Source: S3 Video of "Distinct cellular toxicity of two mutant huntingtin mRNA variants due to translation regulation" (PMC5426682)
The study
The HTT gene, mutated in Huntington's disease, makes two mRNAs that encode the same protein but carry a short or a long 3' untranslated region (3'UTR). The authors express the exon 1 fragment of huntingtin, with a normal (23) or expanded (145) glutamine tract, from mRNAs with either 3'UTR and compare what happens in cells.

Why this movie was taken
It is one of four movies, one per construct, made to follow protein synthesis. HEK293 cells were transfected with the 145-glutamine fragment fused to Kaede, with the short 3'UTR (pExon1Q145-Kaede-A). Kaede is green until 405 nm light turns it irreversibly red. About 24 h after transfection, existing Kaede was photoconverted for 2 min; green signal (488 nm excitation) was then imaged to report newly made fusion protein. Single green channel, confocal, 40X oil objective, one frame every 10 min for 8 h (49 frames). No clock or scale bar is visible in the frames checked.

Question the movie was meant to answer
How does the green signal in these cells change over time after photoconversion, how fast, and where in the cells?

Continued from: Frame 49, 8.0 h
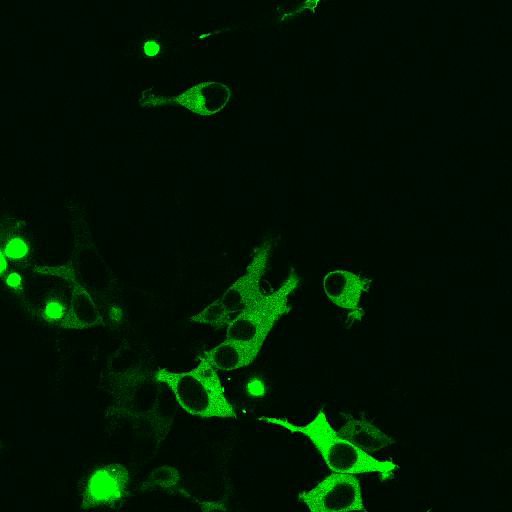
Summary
HEK293 cells translate a plasmid-derived, short-3'UTR mRNA into exon 1 huntingtin with 145 glutamines, fused to Kaede. After photoconversion (0.0 h) little green Kaede remains, apart from two compact, probably pre-existing bodies. Cytoplasmic green rises at a steady pace from the first 10 min, while interphase nuclei exclude it. It never reaches a true plateau in unsaturated cells: all those followed are brighter at 8.0 h than at 5.0 h, by about 20 to 40% in most and twofold in the cell below the bright lower cell. The brightest cells reach the detector's ceiling from about 3 h and only look flat.

Compact bodies appear as diffuse fusion drains in four cells: the left upper cell (2.0 to 3.0 h), the edge cells' neighbour (2.8 to 3.3 h, its body first seen blurred at 3.0 h), the upper edge cell (4.8 to 5.0 h) and the lower edge cell (5.7 to 6.5 h). Polyglutamine assembly probably captured the soluble pool. Inclusions also keep growing: the large pre-existing one nearly triples its bright profile area over 8 h, and the left upper one about doubles its signal after 3.0 h, although its cytoplasm is almost empty. One cell divided between about 2.2 and 2.8 h; its two daughters stay together beside a faint older cell.

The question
Green rises within 10 min, at a nearly constant rate in each cell over the first hours. After 5 h the rise slows to about a third to two thirds of its early rate in several cells, and speeds up in at least one. It is mainly cytoplasmic, spreads into processes, and varies greatly between cells. In some cells it shifts from diffuse to compact bodies within about 20 to 60 min, after which new protein appears mostly in the inclusion.

The steady, sustained gain supports new synthesis, although the first molecules to turn green were probably made before the pulse and matured after it. Saturation, one optical section, bleaching, degradation and sequestration prevent a true synthesis rate. One construct cannot show any effect of the 3'UTR or glutamine length.

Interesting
1. Cells hold bright soluble fusion for hours, then condense it quickly, at different times. This suggests rare nucleation followed by fast growth, as reported for exon 1 in neuron-like cells [PMC4785097]. I am fairly confident, for all four cells. The companion 145-glutamine movie with the other 3'UTR shows the same exchange in one cell after about 7.3 h; in the compared frames of the two 23-glutamine movies I saw no cell empty into a sphere. Unsaturated z-stacks could relate nucleation time to concentration.

2. The dividing cell shows peripheral puncta from about 2.2 h that vanish as its daughters re-enter interphase. Three dividing cells in the companion movies, two with 23 and one with 145 glutamines, fill evenly without such puncta, so they are not a general feature of mitosis with this fusion. They could be reversible assemblies or fusion on mitotic membranes. Confidence is low, from one cell. Membrane markers and more 145-glutamine divisions would separate these.

3. The cell with the large pre-existing inclusion keeps diffuse signal although that inclusion grows steadily, whereas cells with new inclusions largely empty. Its synthesis may keep pace with capture, or its irregular inclusion may recruit less efficiently for its size. Confidence is moderate to low, because glare could add apparent cytoplasmic signal and a saturated body can look wider as it brightens. Photobleaching recovery of inclusions, unsaturated imaging and translation block with cycloheximide could test this.

